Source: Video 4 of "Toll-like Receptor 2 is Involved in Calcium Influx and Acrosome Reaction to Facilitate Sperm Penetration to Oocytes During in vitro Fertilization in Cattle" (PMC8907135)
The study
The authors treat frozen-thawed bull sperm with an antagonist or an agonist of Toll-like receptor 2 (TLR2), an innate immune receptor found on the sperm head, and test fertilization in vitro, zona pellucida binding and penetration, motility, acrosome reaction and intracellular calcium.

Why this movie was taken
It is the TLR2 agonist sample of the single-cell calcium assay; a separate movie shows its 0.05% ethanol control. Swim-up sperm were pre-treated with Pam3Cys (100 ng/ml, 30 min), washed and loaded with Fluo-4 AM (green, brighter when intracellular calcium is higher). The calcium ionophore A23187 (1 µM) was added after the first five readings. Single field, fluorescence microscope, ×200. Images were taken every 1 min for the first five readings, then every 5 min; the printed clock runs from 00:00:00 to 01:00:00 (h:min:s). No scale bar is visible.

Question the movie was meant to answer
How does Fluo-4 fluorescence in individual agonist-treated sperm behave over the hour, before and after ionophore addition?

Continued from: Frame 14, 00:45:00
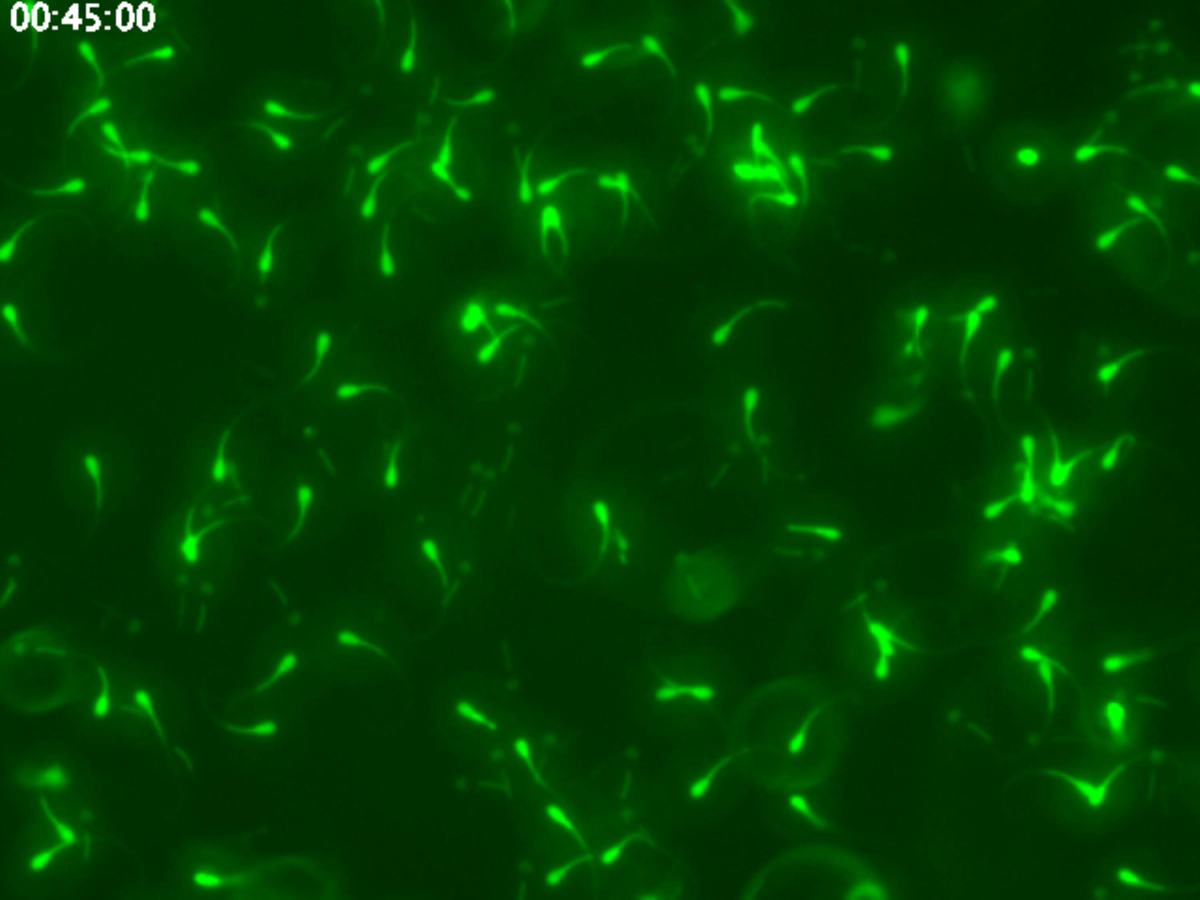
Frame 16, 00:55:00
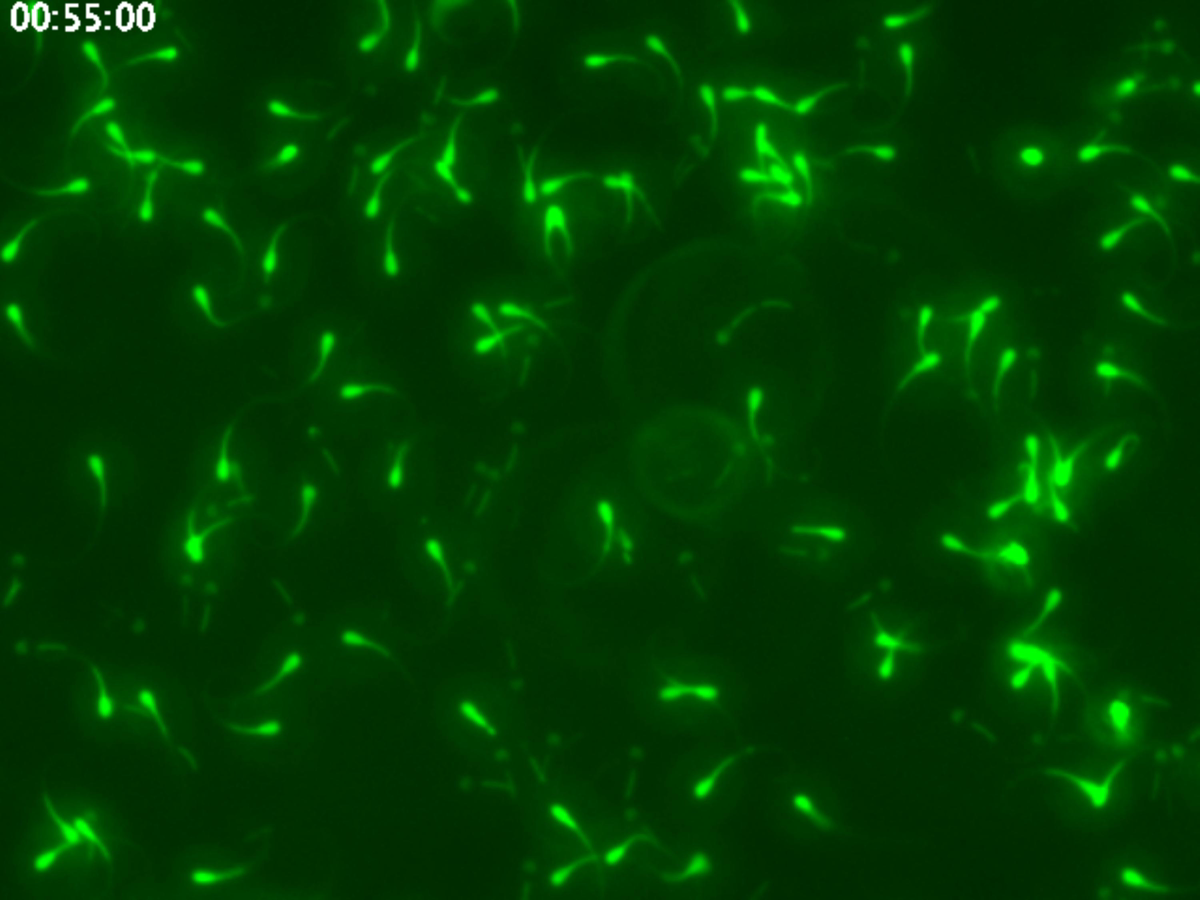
A second responder has probably lost its plasma membrane barrier. Right of centre, the surviving member of the joined pair, bright until fifty minutes, is now dim, with the same head position and tail arc; its partner lost signal half an hour earlier. Its pumps are unlikely to have cleared the calcium this quickly with A23187 present, and bleaching should fade neighbours too, so Fluo-4 leaking through a ruptured membrane fits best. Calcium overload may have caused this, though cryodamage is also possible. Both now resemble the cells that stayed dim from the start. At lower centre, the head that dipped at forty minutes weakened again by fifty and has vanished, while a faint midpiece remains in its old place. This may be a third failure, but the head could have tilted away.

Most settled cells, including the head-to-head pair, keep or slightly raise their calcium signal, so failure is individual rather than population-wide. New sperm meanwhile join the right-hand groups. The sperm near that edge still keeps its head in place while its tail swings round, and the one that had smeared beside a settled cell's tail is back in its earlier pose. Both suggest tethered cells with residual beating, or passive pivoting.

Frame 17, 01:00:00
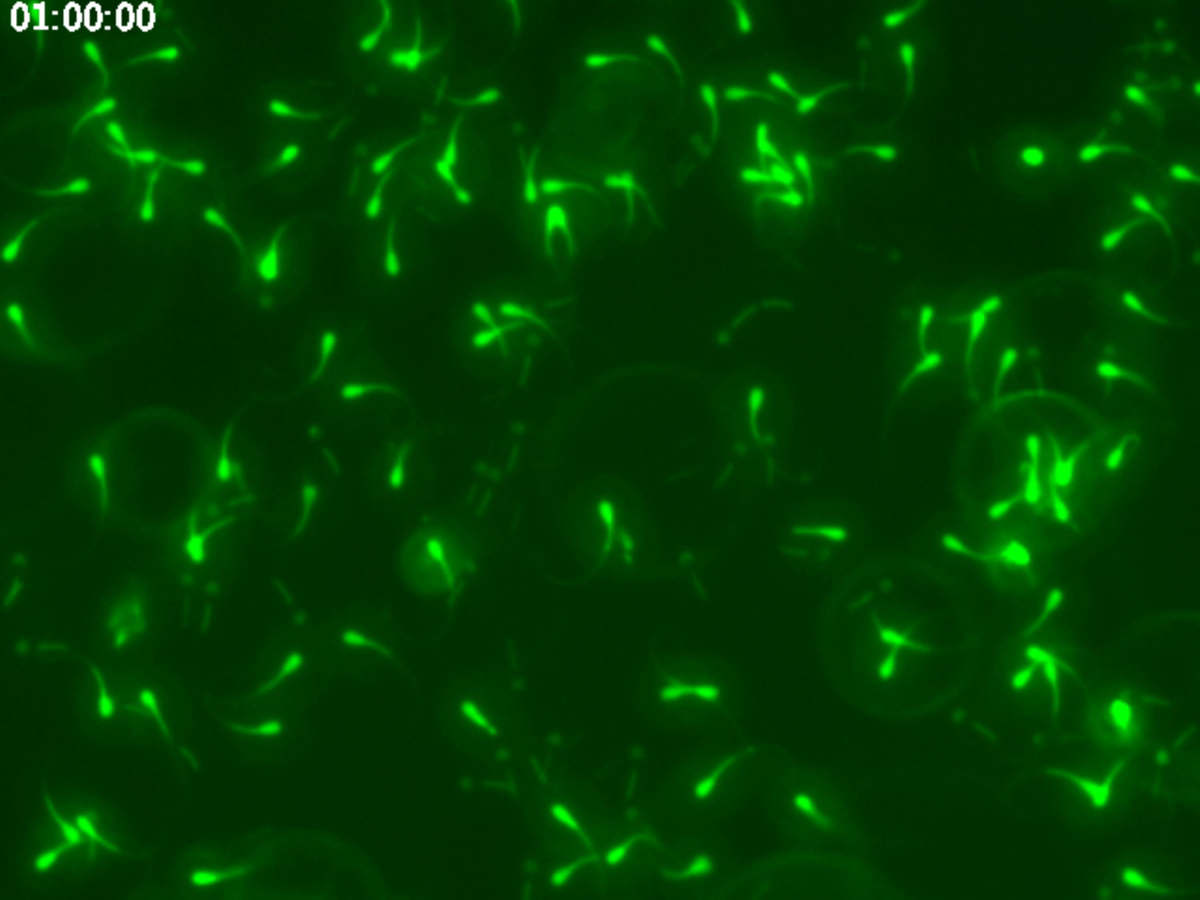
The responding sperm finish the hour still loaded with calcium, about 55 minutes after the ionophore: settled cells, including the head-to-head pair, are as Fluo-4 bright as five minutes before. Both members of the joined pair right of centre stay dim in the same tail arc, so their losses were lasting, which supports dye escape through a failed membrane. The nearest bright sperm keeps its signal, so there is no sign of failure spreading beyond that pair.

Movement persists in a minority. One settled sperm in the upper left has gone, while a nearby head now looks larger and brighter; a second cell landing on it, perhaps the missing one, is likelier than a fresh calcium rise. A single sperm near the top has become a several-tailed group, and a mottled patch at lower left is probably a cell moving during exposure.

Across the hour, individual sperm show a flat baseline, an abrupt ionophore rise, a further climb to fifteen minutes and then a slow creep of about 30% more by the end, with persistently dim cells alongside. Whether Pam3Cys altered any phase requires the ethanol control.

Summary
Bull sperm keep cytosolic calcium low by export. A23187 challenges that balance by carrying calcium across their membranes, bypassing CatSper and other channels. From 0 to 4 min, settled sperm held a low, flat Fluo-4 signal, while swimmers crossed the field with midpieces often brighter than heads. By 5 min, after ionophore, about half of the settled cells shone strongly through head and midpiece, including soft oval heads that had been weak, so calcium had probably flooded in. Small crisp heads with thin midpieces stayed dim, probably because they had lost dye or membrane integrity. Settled responders gained about 70% more by 15 min, then crept up about 30% by 60 min, consistent with entry matching or exceeding export. Dim cells also drifted up somewhat, so part of the creep may be optical, and many heads saturate. Most sperm kept fixed tail arcs, suggesting calcium-induced motor arrest, but a minority still moved, joined or left groups. Two joined sperm right of centre lost their signal, one between 20 and 25 min and the other between 50 and 55 min, probably through membrane failure; a head at lower centre faded by 55 min more ambiguously.

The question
The movie answers this partly. In Pam3Cys-treated sperm, Fluo-4 was low and steady before ionophore (0, 2 and 4 min), rose abruptly by 5 min (four- to five-fold in the head-to-head pair), kept rising to 15 min, and then climbed only slowly to 60 min in cells that kept their place. A dim subset stayed far weaker, and individual responders failed at 25 and 55 min. The first rise falls between sparse readings, so its speed is unresolved. Swimmers exchange places and the field shifts at ionophore addition, so many cells cannot be traced across it. The dye is not ratiometric, and more than half of the bright heads reach saturation by the end. The study's three companion recordings, whose frames carry no treatment label, show the same abrupt rise and slow climb, so neither is peculiar to this sample. Whether Pam3Cys changed the size of any phase needs a matched comparison with the identified ethanol control.

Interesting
1. Signal balance shifted from bright midpieces in many swimmers before ionophore to bright heads afterwards. Mitochondria may hold much of the resting calcium or dye, with cytosolic calcium dominating later. Confidence is low, because swimmers and settled cells differ and beating tails of attached cells may smear their midpieces from view. A mitochondrial marker plus a ratiometric cytosolic dye in immobilized sperm would test it.

2. Two responders in contact failed half an hour apart and came to resemble the cells that stayed dim from the start, suggesting that calcium overload can end in membrane rupture and that those cells had ruptured earlier. I am confident of the two losses, moderately of rupture; contact may be chance. Propidium iodide entry, imaged alongside Fluo-4 with an acrosome marker, would test it.

3. A few attached sperm apparently kept moving after ionophore: one near the right edge reversed its tail between readings with its head fixed. Some sperm may export calcium better or have calcium-tolerant axonemes, and heads may become adhesive as groups gain cells. A23187 stops mouse sperm until removed (PMC5024339), and bull sperm washed after 1 µM swim hyperactively (PMC10766357), so partial arrest is plausible. Confidence is low, because drift can move and gather cells. Fast imaging of tail beat with calcium in single sperm, and group counts with killed-sperm and no-ionophore controls, would separate these.

